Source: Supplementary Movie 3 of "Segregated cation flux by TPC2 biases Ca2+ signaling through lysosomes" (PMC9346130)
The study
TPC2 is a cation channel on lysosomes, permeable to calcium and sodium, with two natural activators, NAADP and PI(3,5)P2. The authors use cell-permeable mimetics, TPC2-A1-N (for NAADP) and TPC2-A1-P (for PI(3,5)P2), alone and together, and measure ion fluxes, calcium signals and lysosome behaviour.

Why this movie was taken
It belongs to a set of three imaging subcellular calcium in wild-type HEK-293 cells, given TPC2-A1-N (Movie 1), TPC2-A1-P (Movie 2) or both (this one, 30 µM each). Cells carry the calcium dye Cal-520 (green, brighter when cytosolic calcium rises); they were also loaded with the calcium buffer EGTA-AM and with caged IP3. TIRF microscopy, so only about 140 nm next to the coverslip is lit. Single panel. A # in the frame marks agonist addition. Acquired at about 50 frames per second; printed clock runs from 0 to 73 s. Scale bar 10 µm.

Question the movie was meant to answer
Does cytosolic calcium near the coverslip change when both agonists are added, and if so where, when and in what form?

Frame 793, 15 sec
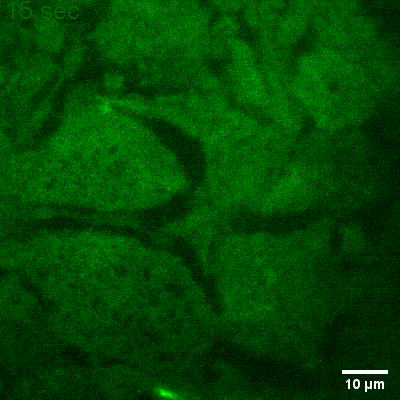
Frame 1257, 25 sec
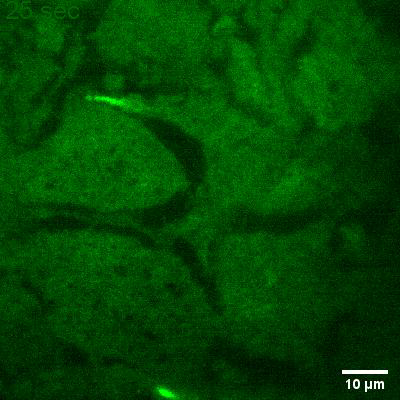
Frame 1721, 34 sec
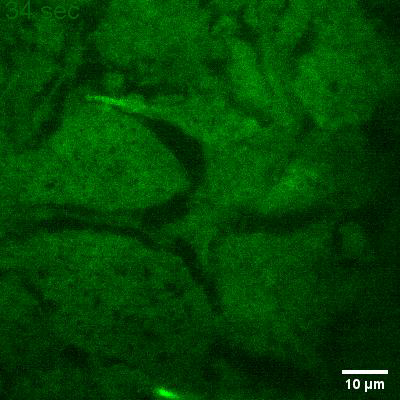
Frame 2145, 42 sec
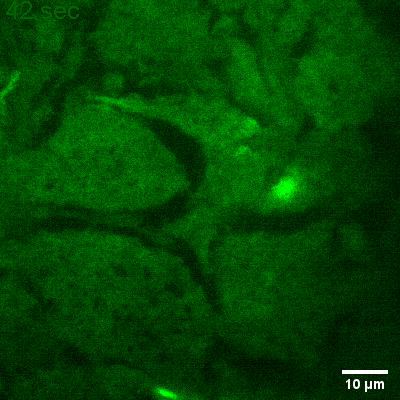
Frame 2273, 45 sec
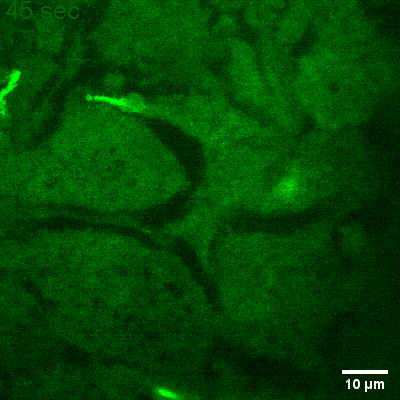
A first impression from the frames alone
One site escalates from brief puffs to seconds-long activity, then its whole cell rises in a graded way with no wave front. Seen: the tapered edge puffs near 15 s and weakly again (about 34-41 s, beside the lit margin). It ignites at 48.9 s and stays active. The footprint then climbs for about 9 s, earlier and higher near the site, and plateaus about 20-30% up while the core shrinks. The rise weakens with distance, which a regenerative wave should not do. Inference: one long-lived source may fill the EGTA locally and spill calcium through the cell, so the global signal would be a slow integral of one site. A diffuse release that outlasts the site is also possible, because the plateau holds while the core shrinks.

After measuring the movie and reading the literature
One lasting calcium hotspot precedes a whole-cell rise
In two cells, each in a different movie and given one or both lysosomal-channel drugs, a single spot at the cell edge switched on and stayed bright for about 20 seconds or more, and calcium then rose slowly through that cell, strongest near the spot; whether the spot supplied all of that calcium is untested.

The tests that would settle the cause (zero external calcium, IP3-receptor-null and TPC2-null cells) cannot be run on these movies, and the diffusion test of whether one site is enough was inconclusive. What follows is order and timing, in few cells.

When both TPC2 agonists are added, one cell shows an orderly sequence. A spot at its tapered edge gives a puff near 16 s and brief events near 41-42 and 47 s, then switches on abruptly at 48.7-48.9 s and stays lit, fading after about 57 s. Most of the 34-41 s flicker the first reader noticed lies on an adjacent lit strip. The footprint follows: onset comes within 0.3 s at 8-11 um but 3.5 s later at 24-28 um, and peak rise falls with distance from 40% to 25%. Delay depends on the threshold chosen, so there is no fixed front. The dark gap and most neighbours do not brighten. The far signal does not hold a plateau; it about halves by 73 s.

Movie 1, with the NAADP mimetic alone, repeats this with a sharper source: a site steps on at 35.4 s, stays almost flat for about 20 s and closes near 55 s, while its cell rises gradually and then declines. So site-first, graded order holds in 2 of 2 cells tested. Timing matches the cell's own site in 3 of 3 Movie 3 cells with sustained sites. Movie 2, with the PI(3,5)P2 mimetic alone, has no cell-wide rise.

A one-pool leak fed by the measured site explains 96-99% of the far time course. Against a single source: site-only diffusion fits Movie 1 only moderately (R2 0.61), a uniform extra source improves both movies, and with one even wrong source positions fit Movie 3. Movie 1's slope breaks 2-3 s before the site closes. The lower cell, without a sustained site, drifts up 5% and is partly 'predicted' by another cell's site. Release recruited by the site therefore remains possible.

The site's identity is unknown. The paper circles the Movie 1 site in Fig. 4d as an elementary event, but reports tuffs lasting tens of milliseconds and does not plot these long openings. The follow-up paper covers local-to-global coupling in general. ER clusters and calcium entry are both live, since TIRF washes used calcium-containing saline, and TPC2-A1-N can raise calcium without TPCs.

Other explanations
(a) Local source plus recruited diffuse release, as in the second IP3-receptor mode of PMC7253181: about 33%. For: the spatial residual and the better fit with a uniform source. Against: timing follows the site, and the far signal turns down close to site closure in Movie 1. Far-field fluctuations rise only from about 5.7 to 7.2, in line with brightness, which argues against many hidden puffs but not against smooth release. (b) Regenerative wave: under 5%; amplitude is graded and delay depends on threshold. (c) Drug effect on the whole cell, independent of the site: about 5%; timing differs between cells of one field and follows their own sites. For it: the slow drift of the lower cell. In Movie 1 the upper cell also creeps up; a weaker intermittent site at x101,y80 was detected there from 45.5 s, but site-first order was not tested. (d) Optical artefact: under 3%. SEPARATE QUESTION, what the site is: an IP3-receptor cluster on ER, plasma-membrane entry or a membrane lesion, or a lysosome. External calcium is a live source: the TIRF washes used HBS2, listed with 1.26 mM calcium, and no zero-calcium step is described for TIRF. A single lysosome looks too small to supply 20 s (inference, not measured). TPC dependence is open: PMC12446622 reports calcium rises to TPC2-A1-N without TPCs.

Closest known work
Nearest: PMC10931537 (opened; text and legends, not its figures or videos): same group and preparation; tuffs plus IP3-receptor events, share of cells that globalize within 90 s (Fig. 4F), and a model in which regional signals precede global ones. Same: local then global. Left as new: a single site open for about 20 s or more, with the cell-wide rise ordered and graded by distance from it (2 cells). PMC7253181 (opened in part): HEK, Cal520, TIRF; puffs stop during the rise and diffuse release sustains it; here a lasting site tracks the rise. PMC3364945 (opened in part): theory in which EGTA shortens release, so a 20-s site under EGTA is unusual. PMC12446622 (opened in part): TPC2-A1-N raises calcium without TPCs, mostly from ER. PMC4701461 (abstract only): long-lasting sparks of up to seconds. PMC3974850 (abstract only): membrane entry sparklets in TIRF.

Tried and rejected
First diffusion fit timed out and was redone on a coarser grid; it does not settle sufficiency, since site-only misfits Movie 1 and a uniform source fits almost anywhere. Duplicate or spliced frames, gain jumps and glare looked for and not found. Far-field flicker as evidence of hidden puffs: no clear excess. Most of the reader's 34-41 s puffs were reassigned to the neighbouring strip. A plateau outlasting the core was dropped. Cross-prediction failed in the lower cell (0.54 from another cell's site). Not tested: whether other sustained bright structures in Movie 3 (rods at the left and bottom edges) are followed by a rise in their own cells. Searches for long-lived focal release feeding a graded global rise found no direct match.

